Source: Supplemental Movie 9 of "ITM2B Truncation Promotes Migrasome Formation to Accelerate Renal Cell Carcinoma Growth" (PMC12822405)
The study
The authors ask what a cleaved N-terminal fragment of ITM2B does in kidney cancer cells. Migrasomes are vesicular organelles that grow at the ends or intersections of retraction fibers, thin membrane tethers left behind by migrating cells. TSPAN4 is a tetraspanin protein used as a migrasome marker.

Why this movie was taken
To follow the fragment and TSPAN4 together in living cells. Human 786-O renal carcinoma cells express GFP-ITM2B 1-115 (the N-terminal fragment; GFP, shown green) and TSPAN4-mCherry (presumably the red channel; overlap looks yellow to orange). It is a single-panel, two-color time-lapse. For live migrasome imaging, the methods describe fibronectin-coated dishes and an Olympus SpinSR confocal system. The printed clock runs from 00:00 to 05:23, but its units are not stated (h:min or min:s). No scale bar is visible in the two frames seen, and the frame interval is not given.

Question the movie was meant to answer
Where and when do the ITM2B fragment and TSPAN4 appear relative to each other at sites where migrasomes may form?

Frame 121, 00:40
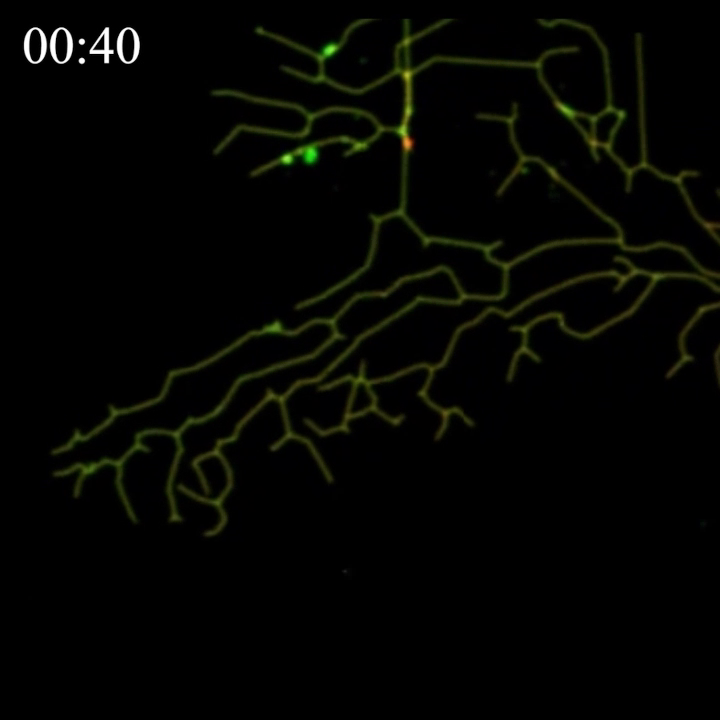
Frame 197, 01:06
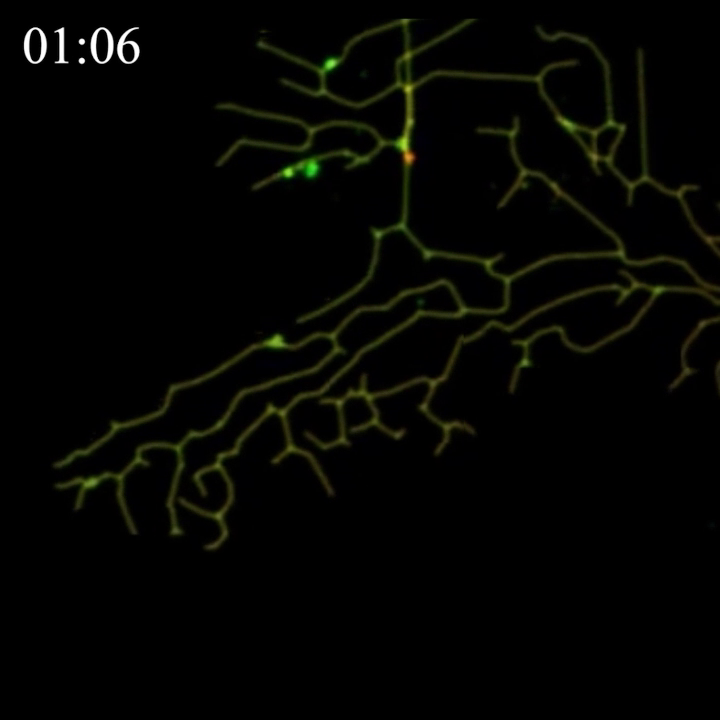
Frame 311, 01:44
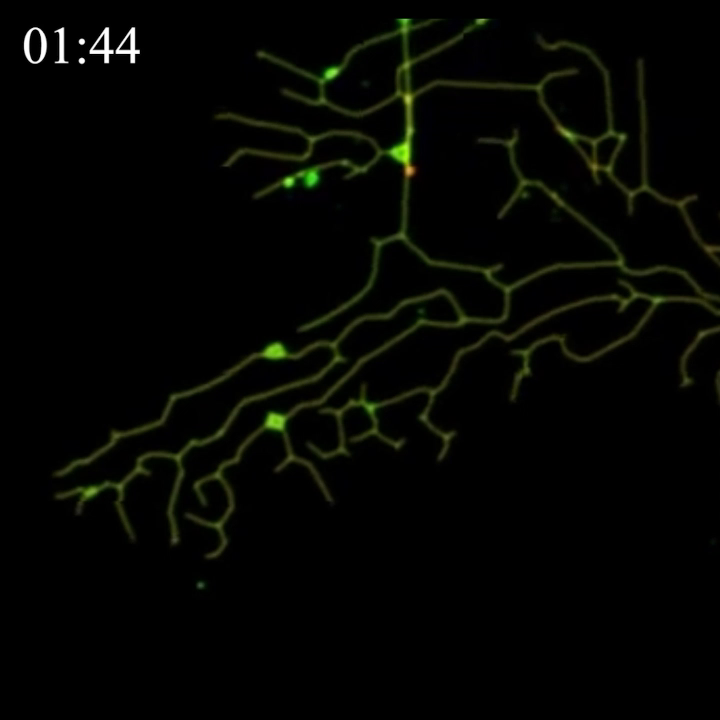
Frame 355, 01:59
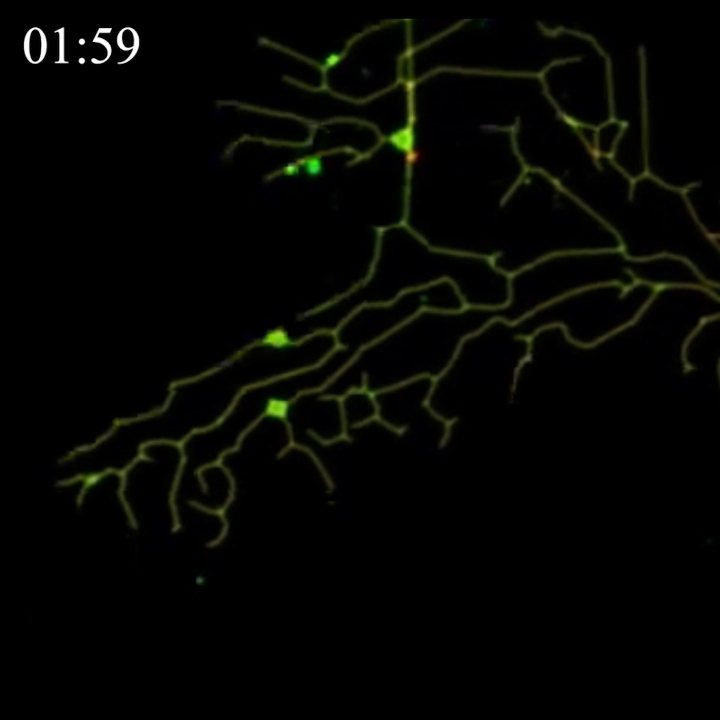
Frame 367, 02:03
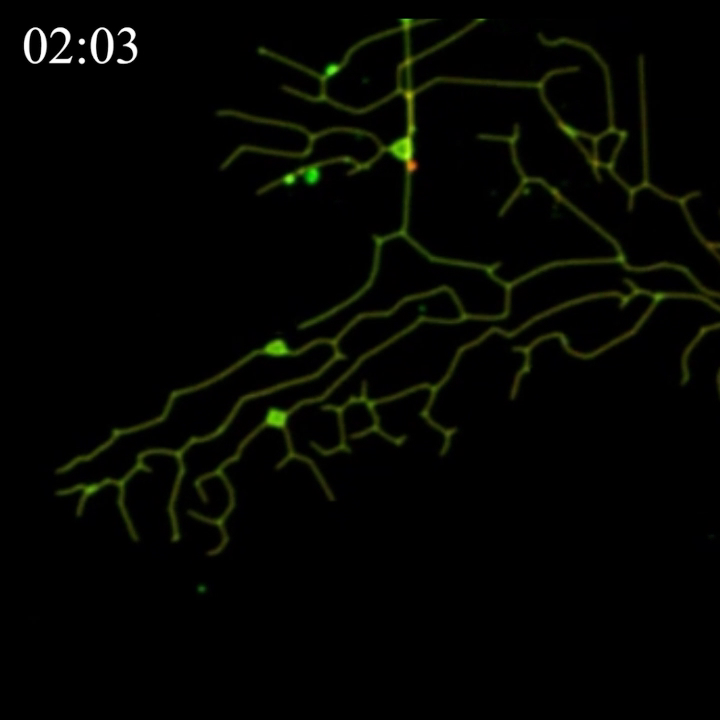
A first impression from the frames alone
Many separate fiber junctions gain fragment in the same short window. Seen: around 01:04-01:13, sites that are far apart become brighter or larger together, after a long interval in which most were bare or fading. Frame 219 is brighter overall, but the changes are concentrated at nodes and several are still visible at frame 247. Inference: unrelated local events should be staggered, so a shared trigger is likely. It could be a pressure, osmotic or temperature change, a release of tension through connected fibers, or a pulse of membrane from the parent cell. The notes treat each site separately and do not explain the shared timing.

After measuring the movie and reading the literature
Fibre junctions swell together loosely, not in step
Six of seven listed junctions in one cell's left-behind fibre network really did gain the cancer-linked protein fragment, but their starts were spread over about 23 minutes, the sharp common moment was exaggerated by video compression, and three of the six later shrank.

When a kidney cancer cell crawls away it leaves a branched web of membrane fibres, and some junctions swell into migrasomes. The first reader saw distant junctions gain ITM2B fragment together around 01:04-01:13 and proposed one trigger. The tests that would settle a trigger (uncompressed images, acquisition log, osmotic step, more fields) cannot be run here.

The growth is real at six of seven listed sites in this single field. Relative to fibre, at matched compression phase, the lower junction goes from 1.47 to 3.28 in green between frames 183 and 219, and its bright area from 28 to 175 pixels. The right-hand loop does not join in, an off-network blob stays flat, and fibre width is constant, which argues against refocusing.

The simultaneity is weaker. Colour is refreshed every 36 frames, including frame 217. Between refreshes colour greys out and changes are postponed: a debris dot is grey at 215 and green at 217. The reader's frames 192 and 219 straddle this reset. Brightness shows four sites starting at frames 149-157, one at 203 and one at 217, about 50 to 73 minutes. Across 47 branchpoints brightness has no significant sharp pulse (p=0.12; p=0.64 without the reader's sites).

Several measurements go against me. Four of six starts lie close together, although just after a refresh. Single-frame green counts peak in the claimed window (18-19 of 41-53, p<=0.001). Brightness shows a broad excess of rises (18 of 47, p=0.0002) and a later joint fall (16 of 47). Neighbouring junctions are not independent, so these p values are optimistic, but a slow shared influence survives.

Afterwards three sites enlarge for hours, while the left corner and split neighbour return near baseline and the far end partly fades. This resembles published formation in which TSPAN4-rich swellings persist and others collapse, and junction-preferring bulging driven by tension. The match is incomplete: two fading sites carried about as much TSPAN4 signal as one durable site.

The source paper shows the three durable sites in Figure 4B, to argue that fragment precedes TSPAN4; in the passages read it says nothing of timing across sites. By eye Movies 6 and 10 show one or two swellings and Movie 3 a staggered, partly overlapping series.

My reading: overlapping junction growth with exaggerated synchrony, about 65%; a slow shared influence, about 23%. The cause is untested.

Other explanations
1. Slow shared drive (tension, osmotic drift, membrane supply) over tens of minutes, about 0.23. For: broad luma excess p=0.0002 also without named sites, fall in 16 of 47 at 289, four close starts. Against: starts not sharp; one field; neighbouring branchpoints not independent, so p is optimistic; loop G does not respond; no medium change in the Methods passages read.
2. Entirely compression or display, about 0.08. For: colour sawtooth and deferral, hard-zero background, start times near refreshes. Against: same-phase area at D rises 28 to 175 px and stays high; Fig 4B, a separate export, shows A, C, D growing.
3. Refocus or exposure change, about 0.04. For: fibre green rises about 6% at 217, and a new debris dot appears at 215. Against: constant fibre width, flat blob, non-responding loop, lasting growth.

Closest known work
Nearest: PMC11900186 (passages opened). A hypotonic step makes bulges on retraction fibres within tens of seconds, over 80% at three-way junctions, gone after 3-5 min. Same: several junctions bulge and some relax. Differs: imposed trigger, seconds to minutes, L929 cells, WGA.
PMC9950420 (passages opened): swellings low in TSPAN4 come first; those enriched in TSPAN4 are stable, others shrink back. Same: durable and transient swellings coexist. Differs: NRK cells, no ITM2B, no onset synchrony in the passages read. Against a clean match here: at frame 255 transient E (red 2.09) and partly fading F (2.17) equal durable C (2.20) and approach D (2.40).
PMC12822405 (source, passages opened): same field, three sites, no timing analysis found.
PMC10397319 (search abstract only, not opened): PIP5K1A-PI(4,5)P2-Rab35 acts before migrasome formation.
Left as new: only a loose, unperturbed, tens-of-minutes clustering of junction swelling in one field.

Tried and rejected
Branchpoints detected only at frame 219 (selection bias) were redone on seven reference frames. Raw green onsets were rejected because colour is deferred to refreshes; luma and same-phase sampling were used. Focus change was tested by fibre width and not supported. A sharp luma pulse was sought and not found; the same measure did find a broad rise and a fall. In a check the auto-detected point nearest to C was 58 px away and was discarded. Movies 3, 6 and 10 (first 160 kept frames) show no comparable 36-frame blue sawtooth, so they do not share this particular artefact as measured.

